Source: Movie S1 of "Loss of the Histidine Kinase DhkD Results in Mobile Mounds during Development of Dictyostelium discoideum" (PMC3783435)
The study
The authors disrupt the dhkD gene in the parental strain Ax4 and compare the multicellular development of the null cells with that of Ax4. Histidine kinases are receptors that start phosphorelays; those already characterised in this organism act through RegA, a cAMP phosphodiesterase.

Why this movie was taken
It follows development of the dhkD null strain (BS170); a companion movie shows Ax4. Cells were grown on bacteria, harvested and plated for development. Only 3 to 5% of the cells express GFP (bright in these greyscale fluorescence images), so that individual cells can be followed; the other cells are unlabelled. GFP here is a general cell label, not a cell-type marker. The single panel was filmed with a 5X objective, one image every 3 min, for 2.5 h starting at the mound stage, when cells have gathered into multicellular mounds. The printed clock runs from about 1 h to 3.5 h; its zero point is not stated. No scale bar.

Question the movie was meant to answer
How do mounds lacking DhkD, and the cells within them, behave over this period?

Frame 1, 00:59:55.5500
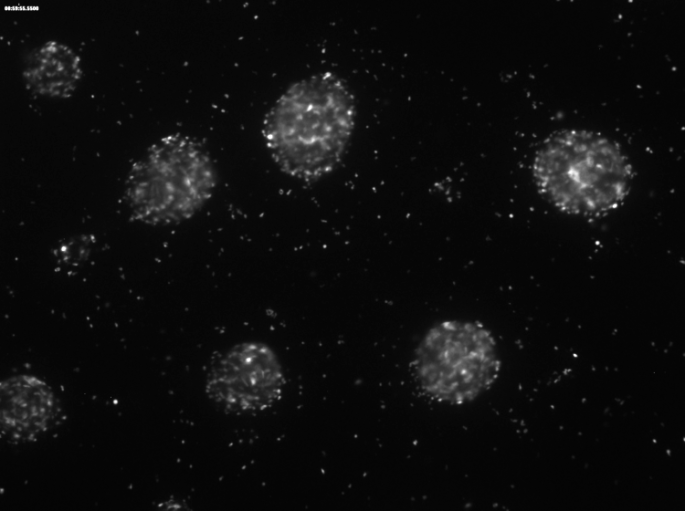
Starving *Dictyostelium* amoebae have gathered into mounds, the first multicellular stage of their development. In wild-type strains, relayed cAMP pulses guide aggregation, and adhesion and a secreted matrix hold the mound together. Cells inside then move, often in rotation, while prestalk and prespore cells differentiate and sort, and prestalk cells form a tip that organises the slug or fruiting body. Inside the cells, cAMP activates PKA while RegA degrades cAMP. Known histidine kinases feed phosphorelays that raise or lower RegA activity, so losing DhkD could plausibly disturb cell movement, the timing of development or tip formation. The movie tests the first and last of these most directly.

At this point the dhkD nulls have clearly aggregated: seven compact, rounded mounds stand apart, with no inflowing streams and no obvious tip. DhkD is therefore not essential for reaching this stage. Labelled cells are spread throughout each mound, resolved singly at the margin and blurred together where the mound is thicker. The brighter patch inside the rightmost mound may be a chance cluster of labelled cells; GFP marks no cell type, so it cannot be read as sorting. Many single cells and a few loose clusters remain outside, either late arrivals or cells that never joined. Movement cannot be judged from one frame.

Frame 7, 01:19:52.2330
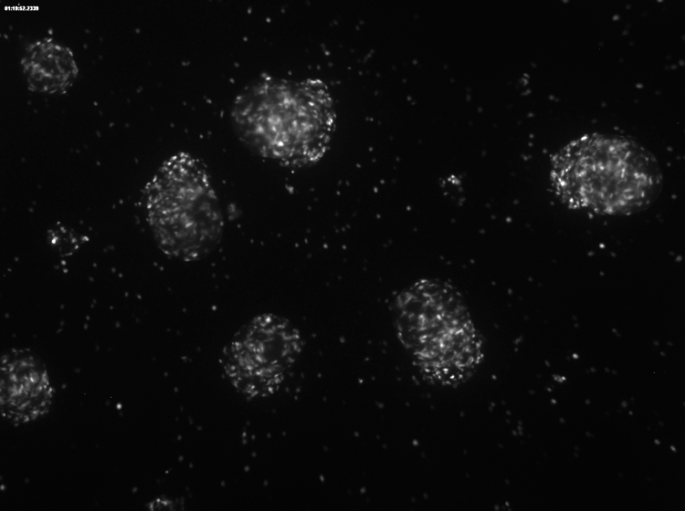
The dhkD null mounds are breaking their round symmetry and shifting bodily, so their cells must be moving in a coordinated way. Five of the larger mounds elongate or stretch, and neighbours travel in different directions while most scattered cells hold position, which rules out stage drift. Displacement is slight at first and clearest after about 01:10. Several mounds now have a smooth advancing side and a ragged rear where single labelled cells trail; the smallest mound barely moves.

Early on, labelled cells in the rightmost mound line up in concentric arcs, consistent with rotation, though individual paths cannot be followed at 3 min spacing. Its bright central patch has since dispersed, supporting a transient cluster rather than sorting. Probably rotation is giving way to directed movement, as cAMP signalling becomes off-centre; no distinct tip is visible. Sharper cells within mounds may partly reflect a focus change, so flattening is uncertain. Outside, a loose cluster has tightened, so some non-mound cells can still gather.

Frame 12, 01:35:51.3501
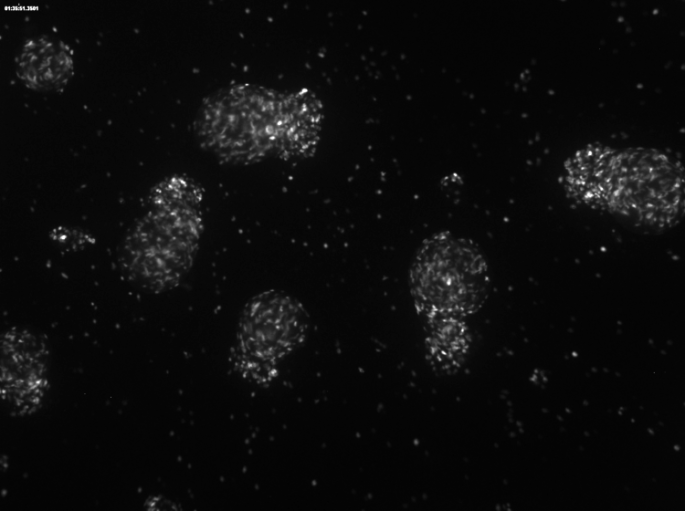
The dhkD null mounds are stretching themselves into two parts because their leading cells advance faster than their rear cells follow. A waist appears in several mounds and deepens gradually. It goes furthest in the mound right of centre, where a round front body is joined to a smaller rear mass by a narrow neck, though complete separation has not occurred. Neighbours still head in different directions, so each mound probably has its own guidance rather than a shared outside cue.

Labelled cells in the rightmost mound's front again form arcs, and several fronts stay rounded, so rotation probably continues during migration; this weakens the earlier idea that one replaces the other. The rear cells look sharper and more separate, perhaps because that part is thinner or better focused, and they cannot be called a cell type. A cAMP source in the front part could draw cells forward while weakly coupled rear cells lag; alternatively, two competing signalling centres could be dividing the mound. The broad fronts show no distinct tip.

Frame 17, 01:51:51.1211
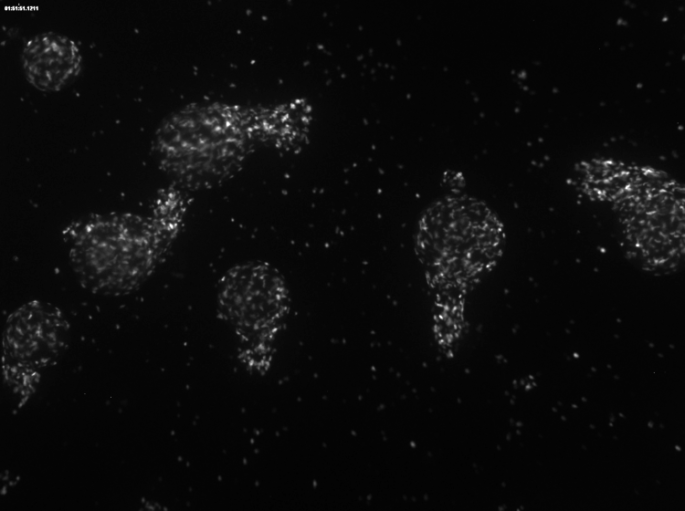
The dhkD null mounds now look like one broad head trailing a tail, because their fronts advance while the rear cells narrow and follow more slowly. In the mound right of centre the head gains labelled signal while the rear mass loses a little, so some rear cells are probably being drawn in. The left-of-centre mound does the reverse and leaves a growing share of its cells in the tail. One head per mound weakens the idea that two signalling centres were splitting each mound; a dominant cAMP source in the head, with adhesion holding the tail on, fits better. The centres of these two heads dim relative to their rims while focus stays steady, so the bodies are probably thinning as they spread.

The heads also gather cells they meet. The left mound reaches a loose cluster that had barely moved and takes it into its margin, and the right-of-centre head now touches another. The upper mound curves toward its neighbour's tail, perhaps responding to its signal, and the rightmost head also turns, so direction is not fixed. Circumferentially aligned cells again suggest rotation in the heads. The smallest mound stays round, and no head shows a distinct tip.

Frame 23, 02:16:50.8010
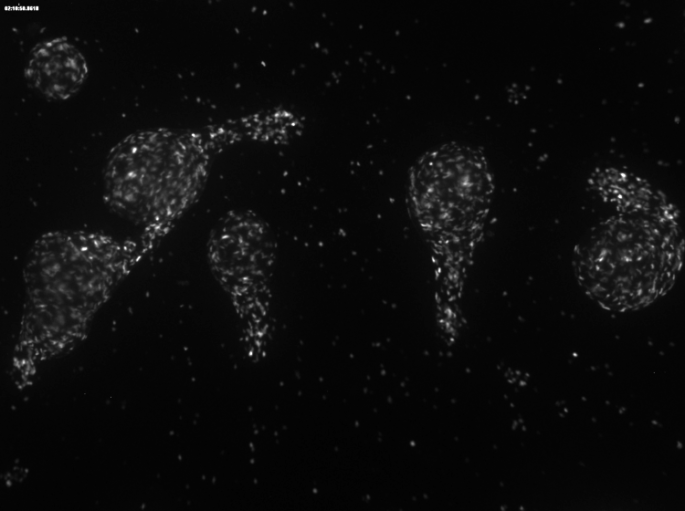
The dhkD null mounds are now joining into larger bodies. The left and lower-left mounds meet roughly head to head, and their boundary fades until they form one mass with a tail still trailing from the lower-left partner. Their cells evidently adhere to each other, and a shared cAMP signal may help them merge, though cell mixing is not resolved. The upper head joins the left mound's tail, but a thinning strand of cells links them without full fusion. The right-of-centre head has absorbed the loose cluster it touched.

Elsewhere, heads outrun their tails: the two separate mounds near the centre lengthen into tapered, club-like shapes. The right-of-centre tail now keeps almost the same labelled signal, so it is mainly being stretched rather than emptied, while the left-of-centre tail still takes a growing share. The rightmost head doubles back beside its own tail, with cells aligned around its rim, consistent with rotation turning its course. The smallest mound shifts only slightly. No distinct tip has appeared; whether that is a defect needs the Ax4 comparison.

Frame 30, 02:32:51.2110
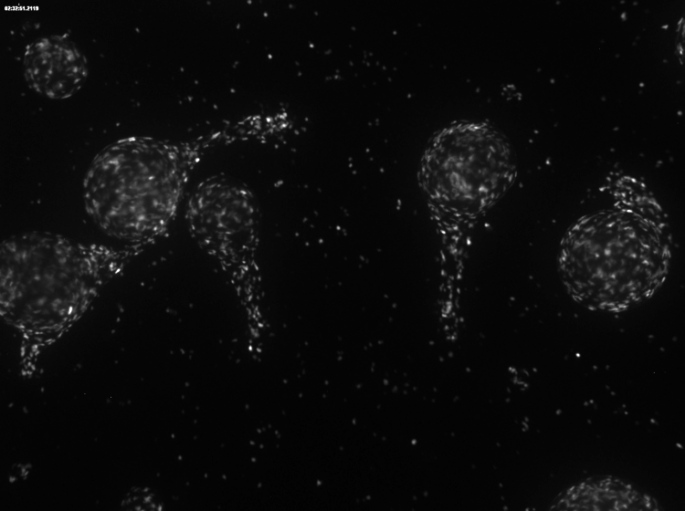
The dhkD null heads are rounding into rotating bodies that begin to take up their tails. In the merged left mass, one very bright cell can be followed along the inner side, from near the top toward the bottom, at a pace that would give a full turn in roughly 40 min, while the mass itself moves partly out of the field. In the neighbouring upper head, a bright cell briefly travels the opposite way around the rim. Paths at 3 min spacing remain tentative, but with the continuous rings of aligned cells, they strengthen the case for rotation, with each head probably setting its own direction.

Right of centre, the head widens and advances while its tail thins, its far end staying almost in place; the rightmost tail also shrinks. The balance therefore seems to be shifting from stretching toward uptake of tail cells. Cell strands still link the upper head to the merged mass without fusion. Other aggregates move in from the edges, so mobility is general, although the smallest mound barely travels. No distinct tip is visible.

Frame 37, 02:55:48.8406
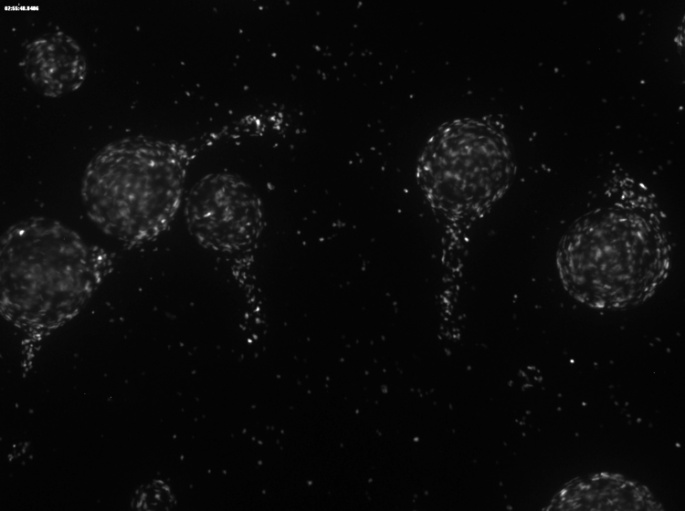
The dhkD null heads have largely stopped travelling and now rotate in place, so internal movement continues without carrying the bodies forward. In the merged left mass, the very bright cell passes along the lower rim at a pace of about 45 min per turn, leaves the field at its lower edge-side rim, and what is probably the same cell returns about 10 min later higher on that side, still going the same way round. In the upper head, a bright rim cell runs the other way. Both match the directions seen before, so each rotation persists and differs from its neighbour's. The right-of-centre and rightmost heads turn in the merged mass's sense. The smallest mound, which barely travels, turns the other way, so rotation does not require migration.

The left-of-centre club becomes a rounder, slightly wider head as nearby tail cells enter it. Far tail ends barely move while the tails thin, so uptake is incomplete and some cells are probably being left behind through weak adhesion or guidance. The strand joining the upper head to the merged mass is also giving way. Heads still attract or adhere to cells: a loose cluster reaches the right-of-centre head's margin. No distinct tip is visible, so nothing shows rotation resolving into slug formation.

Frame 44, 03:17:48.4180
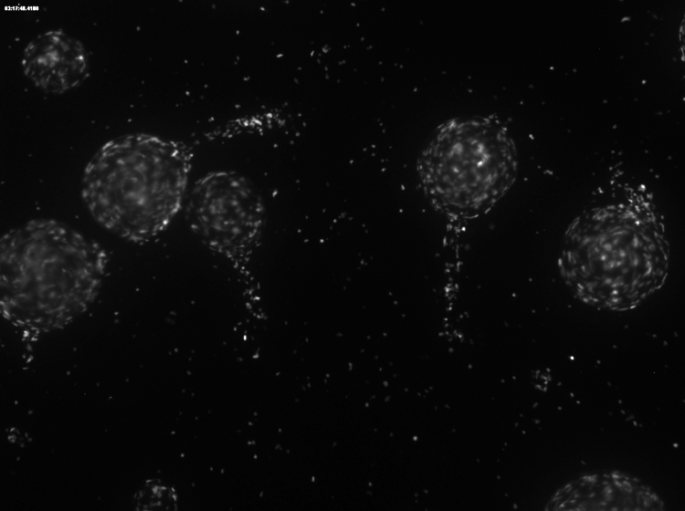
The dhkD null heads keep rotating in place and are closing off as separate round bodies. In the merged left mass, a very bright cell runs along the upper rim, and probably the same cell is on the lower rim about 12 min later, suggesting a full turn takes roughly 25 min, faster than earlier. The left-of-centre head appears to turn in the same sense, since its bright cell climbs from the inner left to the top. The upper head turns the opposite way and touches this neighbour without fusing, so contact alone does not align rotation or merge bodies.

The strand between the upper head and merged mass has broken and its stubs are shrinking into each rim. The upper head's tail thins to a sparse trail near its base while most of its cells stay gathered at the far end; gaps between such rare labelled cells need not be physical breaks. Other tails thin with fixed ends, their heads gaining some of the cells. Two loose clusters tighten, so leftover cells can still gather. Brighter centres in two bodies could be chance or thickening. No tip is visible, although one rising toward the objective could be missed.

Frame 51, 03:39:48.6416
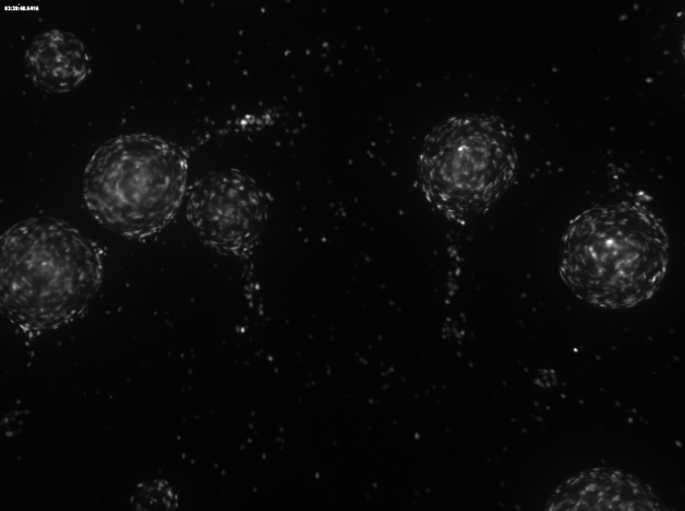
The dhkD null heads stay in place and keep circulating while labelled cells build up over their centres. In five heads the middle brightens relative to the rim. The rise begins by about 03:20, before a focus shift toward the upper part of the bodies at about 03:27 strengthens it, and it remains at the end. In the upper head a compact bright spot lasts only minutes, but its centre stays brighter. The heads are therefore probably thickening into domes again after flattening during travel; GFP marks no cell type, so this cannot be read as prestalk sorting. No body raises a tip.

Most of the remaining tail cells are either taken in or left behind, though defocus exaggerates the late thinning. The rightmost head absorbs much of the crowd at its shoulder, the merged left mass draws in most of its short tail, and the far end of one central tail remains as a small cluster. The upper head still touches its neighbour without fusing.

Overall, mounds lacking DhkD travelled, merged and rounded up again without a visible tip. In the Ax4 movie, mounds contract almost in place and develop intensely bright, blurred centres and rings, as expected of tips and fingers rising out of focus. In other work, dhkD null mounds also arrest without tips; adenosine deaminase or ammonia restores tips, and ammonia raises cAMP (PMC12711200). Weak cAMP signalling could thus uncouple motility from tip formation, but this movie does not measure it.

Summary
Starved *Dictyostelium* cells adhere into mounds. In wild-type strains, cAMP signals guide the cells as they rotate, sort and build a tip. The dhkD nulls were already in compact mounds at about 01:00. By 01:20 the larger mounds had broken symmetry and were migrating in different directions. At 01:36 they had waists, and by 02:11 they were broad, probably flattened heads drawing out tails. Two mounds fused completely, and heads also took in loose clusters on their paths. From about 02:30 the heads rounded up, and by 02:56 they had nearly stopped travelling while cells kept circulating. In the merged mass one turn took roughly 45 min at first and about 27 min later, if the bright cell followed is the same one. Tails thinned as some cells entered the heads and others were stranded. From about 03:20 labelled cells built up over the head centres, probably as the bodies thickened again. At 03:40 the bodies were round, with cells aligned concentrically and no visible tip. Probably each head's own cAMP signal guided its cells and adhesion held it together, but this movie reports neither. The sparse GFP shows movement, not cell type.

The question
Mounds lacking DhkD stay motile and cohesive: they travel, stretch, merge and round up again (01:36 to 02:56). The right-of-centre mound moved about two of its own diameters. Their cells keep moving, mostly in circles, through 03:40. No body forms a visible tip or becomes a slug within about 2 h 40 min by the clock. Over the same number of frames, Ax4 mounds contract almost in place, shifting less than a third of a diameter where measured, and most develop very bright, blurred centres or rings, as expected of rising tips and fingers. Travelling as tipless mounds and failing to raise a tip therefore go with loss of DhkD, given one movie of each strain and no rescued strain. Other work agrees: dhkD null mounds arrest without tips, and adenosine deaminase or ammonia restores tips (PMC12711200). The movie follows individual cells only partly, because 3 min spacing makes most paths ambiguous. It does not reveal sorting, cAMP or RegA activity, and a small tip pointing toward the objective could be missed.

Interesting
First, three neighbouring bodies on the left appear to rotate like meshed gears: the outer two turn in one sense and the middle one in the other. Adjacent rims would then move together, perhaps through contact or shared signalling. Confidence is low: the outer left-of-centre head's direction is only weakly supported, and random directions would give this pattern one time in four. Two separate heads farther away turn in the majority sense. Faster imaging of many touching and separated pairs would test it.

Second, whole mounds migrated without a visible tip, then stopped while rotation continued and, in the merged mass, probably sped up. The right-of-centre head also rotated while it travelled. Translocation may need an off-centre signal that rotation does not. Confidence is high for the behaviour, low for the cause. In another tipless mutant, adgf null, mounds also rotate and cAMP waves are circular instead of spiral (PMC12711200), so a cAMP reporter in dhkD nulls, with and without ammonia and in a DhkD-rescued strain, would help.

Third, the smallest complete mound barely travelled, yet its cells rotated consistently. A small body at the lower edge also stayed put, so migration, but not rotation, may need a minimum size. Confidence is low, with few cases and one cut off by the field. Mounds made from graded cell numbers would test this.

